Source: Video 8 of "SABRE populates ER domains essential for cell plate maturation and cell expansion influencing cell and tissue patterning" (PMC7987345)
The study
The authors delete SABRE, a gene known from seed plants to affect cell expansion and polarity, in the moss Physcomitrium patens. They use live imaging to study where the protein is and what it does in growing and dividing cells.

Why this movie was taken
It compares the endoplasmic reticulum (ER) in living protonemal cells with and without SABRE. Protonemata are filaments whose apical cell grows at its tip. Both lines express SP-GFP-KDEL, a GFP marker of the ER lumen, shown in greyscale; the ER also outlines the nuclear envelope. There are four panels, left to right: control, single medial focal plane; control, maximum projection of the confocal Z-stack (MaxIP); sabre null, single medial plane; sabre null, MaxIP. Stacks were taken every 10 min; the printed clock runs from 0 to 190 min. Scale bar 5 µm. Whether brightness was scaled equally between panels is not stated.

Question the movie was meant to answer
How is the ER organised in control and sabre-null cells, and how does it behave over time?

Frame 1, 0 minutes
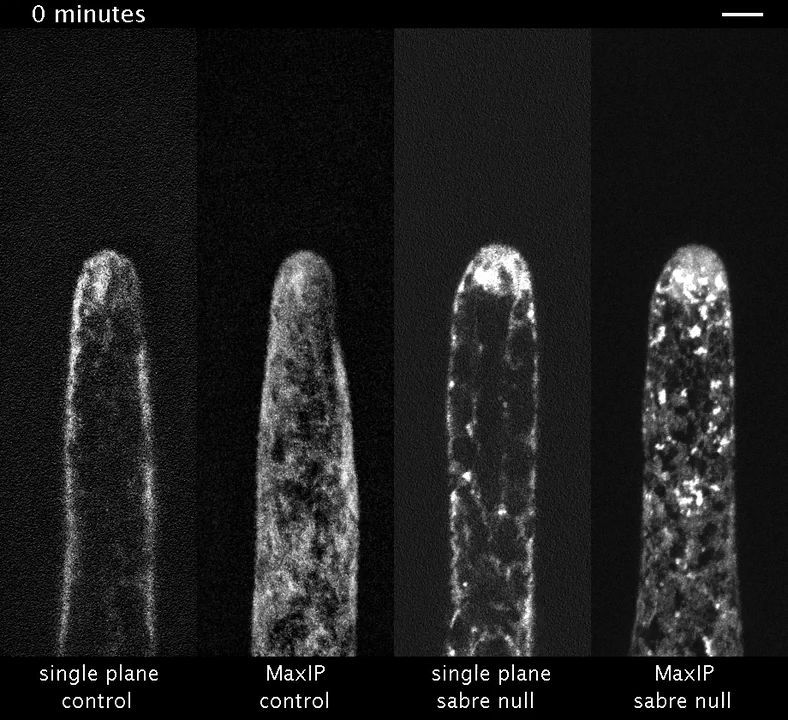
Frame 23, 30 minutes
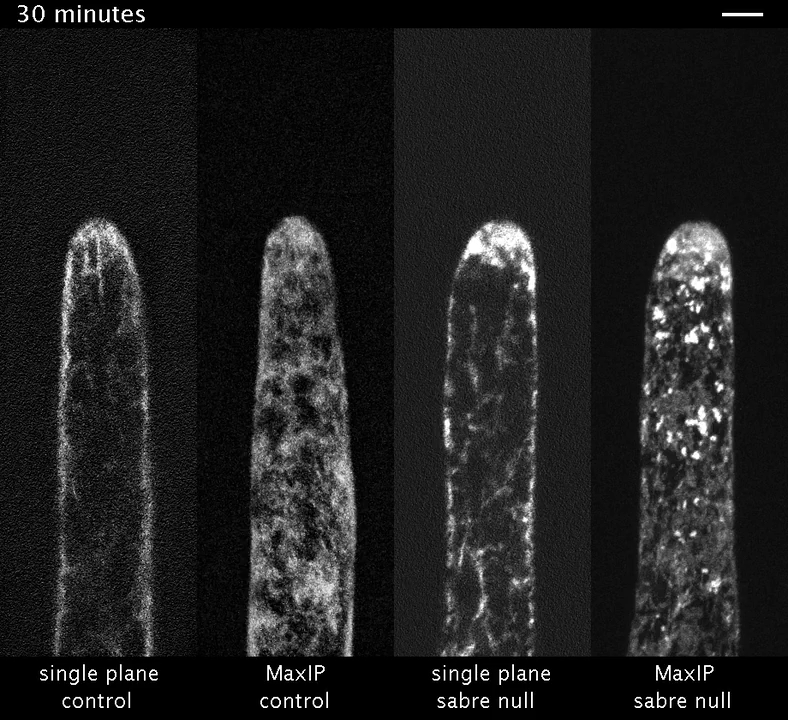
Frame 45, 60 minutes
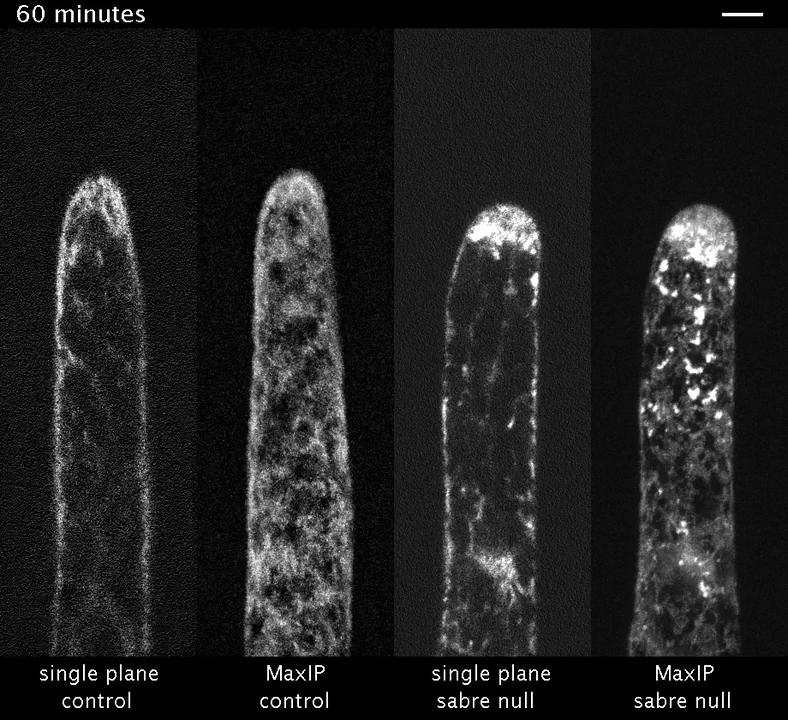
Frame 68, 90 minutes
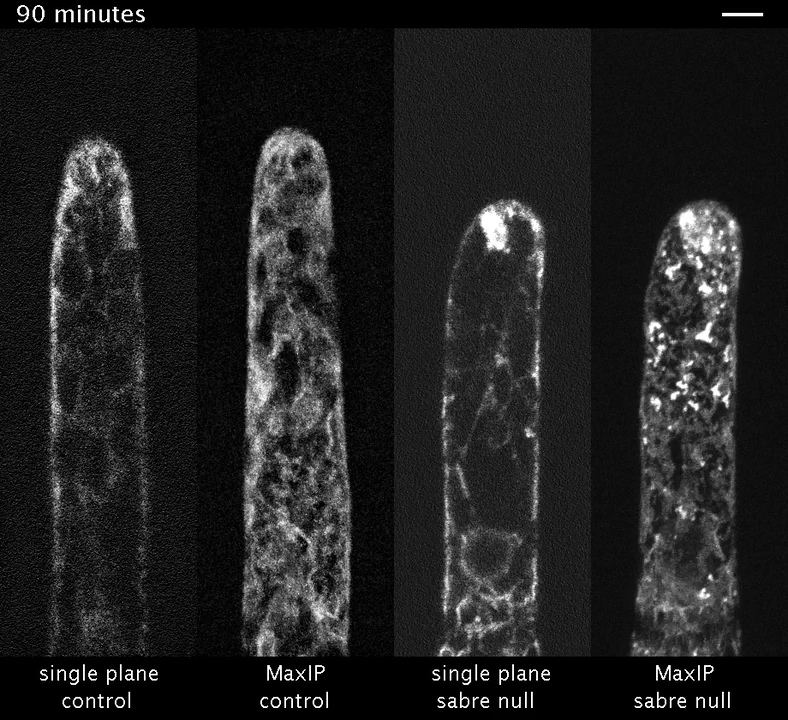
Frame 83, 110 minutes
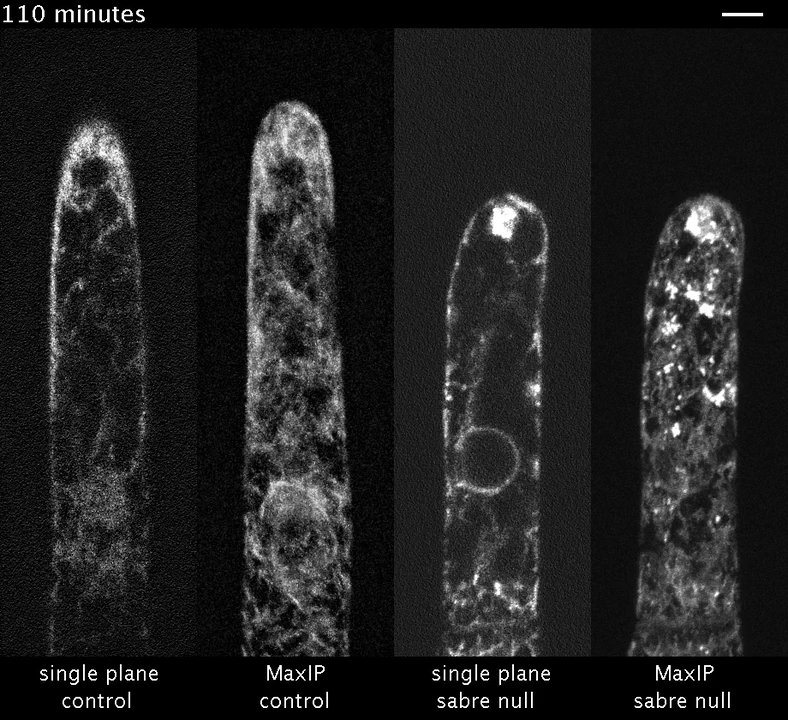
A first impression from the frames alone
ER clumping in the null is zoned: clumps fill the tipward part of the cell and give way to a dim, nearly clump-free mesh around and behind the nucleus. Seen: the null lumen gathers into bright clumps at every time point, but they are concentrated in about the distal 25-30 µm. From about 50 to 90 min they give way over a short distance to a smoother, dimmer mesh. After division most clumps lie tipward of the daughter nucleus, and few lie between nucleus and septum, apart from the ER mass near the septum. A defect in ER shaping acting equally everywhere would not predict such a zone. Inference: clumping may need a condition that varies along the cell, such as tipward actin-myosin flow, calcium, secretory load or chloroplast crowding, or the nucleus may organise smooth ER around itself. If the cell base tilts out of the stack, the proximal ER could look dimmer for optical reasons.

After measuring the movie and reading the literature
ER clumps in mutant crowd the growing end
In the projection of one moss cell lacking SABRE, bright clumps of endoplasmic reticulum cover more of the 20 µm behind the tip dome than of the next 18 µm at all 20 time points, but the single medial plane of the same cell does not show this by brightness, so an imaging cause is not excluded.

The deciding test cannot be run: the raw stack, its depth and other null projections are not available. The nearest substitute, the medial plane of the same cell, came out mostly against the zone. Bright area and clump count there are higher distally at only 8 of 20 time points each; only contrast is, at 19 of 20.

In the projection the first reader's description holds for the one null cell filmed. Beyond the bright dome, clumps cover more area at 8-28 µm from the tip than at 28-46 µm at all 20 time points, by fixed or local threshold. Their density is about three times higher in front of 27 µm (7.1 versus 2.3 per 100 µm2). Median ER signal changes little, so the proximal mesh lacks clumps more than it is dim. The control projection has a distal excess at 7 of 20 time points, though on average one appears late.

The edge is sharpest at 50-130 min, at 26-29 µm. It is ill-defined at first, moves to 31-37 µm from 140 min, and is not significant at 160-190 min. These are repeated views of one cell.

Does the nucleus set the zone? Probably not alone. The zone exists with the nucleus at the bottom of the field, and at 80-90 min the edge lies over 17 µm tipward of the nucleus. After division clumps are mainly tipward of the nucleus at 9 of 9 time points, but edge and nucleus then drift together (r=0.58), while from 80 min on r=-0.09.

The leading reading, at about 45%, is that surface aggregates follow the normal polarity of the apical cell. Other organelles in moss protonemata have tip-high gradients, and SABRE puncta are densest near the tip, although that region looks only about 11 µm long. A projection that misses the clump-bearing face further back is a close rival, at about 35%. The medial plane also contains nuclear and division-site ER proximally, so it does not settle the matter. Flow, calcium and secretory load are untested.

The paper reports the aggregates without their position. Fig. 6A shows two null cells compatible with a tipward bias in short fields. Two null cells in Video 10 are almost clump-free in single planes, two null tips in Fig. 4 supplement 2D lack obvious aggregates, and Fig. 7 shows no apical zone. What is left as new is a position measurement in one cell. Full-depth stacks of many null cells, scored against tip and nucleus, would settle it.

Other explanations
1. Projection coverage or tilt, about 35%. For: the medial plane lacks the zone by area and count, 8/20, and its wall peaks are equal along the cell (128/120/132/130 at 0-40 min); stack depth is not stated. Against: median projection signal is nearly level; medial contrast is higher distally at 19/20. The medial plane also contains nuclear, strand and division ER proximally, so it is not a clean test of cortical clumps. The raw stack is needed.

2. The nucleus organises smooth ER or bars clumps, about 15%. For: 9/9 post-division time points have clumps mainly tipward of it; r=0.58 between step and nucleus, 110-190 min. Against: the zone precedes the nucleus; r=-0.09 over 80-190 min; both drift basally together later.

3. Display scaling or saturation, under 5%. About 2% of null MaxIP pixels are near saturation, but a relative threshold agrees.

4. Chloroplast bleed-through, under 5%. Clumps are about 0.8 µm2, smaller than the chloroplast ovals in Fig. 4A. No chlorophyll channel to test it.

Actin-myosin flow, calcium and secretory load cannot be tested here; the paper reports the cytoskeleton unaffected in the null.

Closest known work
PMC7987345 (source, opened): nearest; same aggregates and same movie. Left as new: only their measured position along one cell's projection.
PMC3476433 (opened, passages): tip-high gradients of Golgi, chloroplasts, mitochondria and peroxisomes in wild-type moss protonemata; ER not among those four, no mutant.
PMC11990657 (opened, passages): review of moss ER-plasma membrane tethers; no SABRE match returned.
Chang et al. 2020 (COPII loss, aggregated ER in moss): known only through the source paper; three searches did not find it, so it may already show zoning.
PMC7606470 and PMC7613979: abstracts only; Arabidopsis ARK1/RHD3 and bridge-like lipid transfer proteins.

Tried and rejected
- Same clump measure in the medial plane: came out against zoning by area and count, 8/20 each; contrast 19/20.
- Fixed threshold alone: repeated with a relative one and at three levels.
- 90% cumulative distance as boundary: noisy (25.7-43.6 µm by fixed threshold), replaced by a step fit.
- Boundary fixed in the laboratory frame: not favoured, not excluded (SD 5.1 versus 4.9 µm fixed threshold; 3.5 versus 2.2 µm relative).
- Clump tracking: overlap between 10-min frames 0.175 versus 0.080 for shifted copies, too low to follow clumps.
- Nucleus detection before 80 min unreliable and not used.
- First profile script returned nothing and was rewritten.

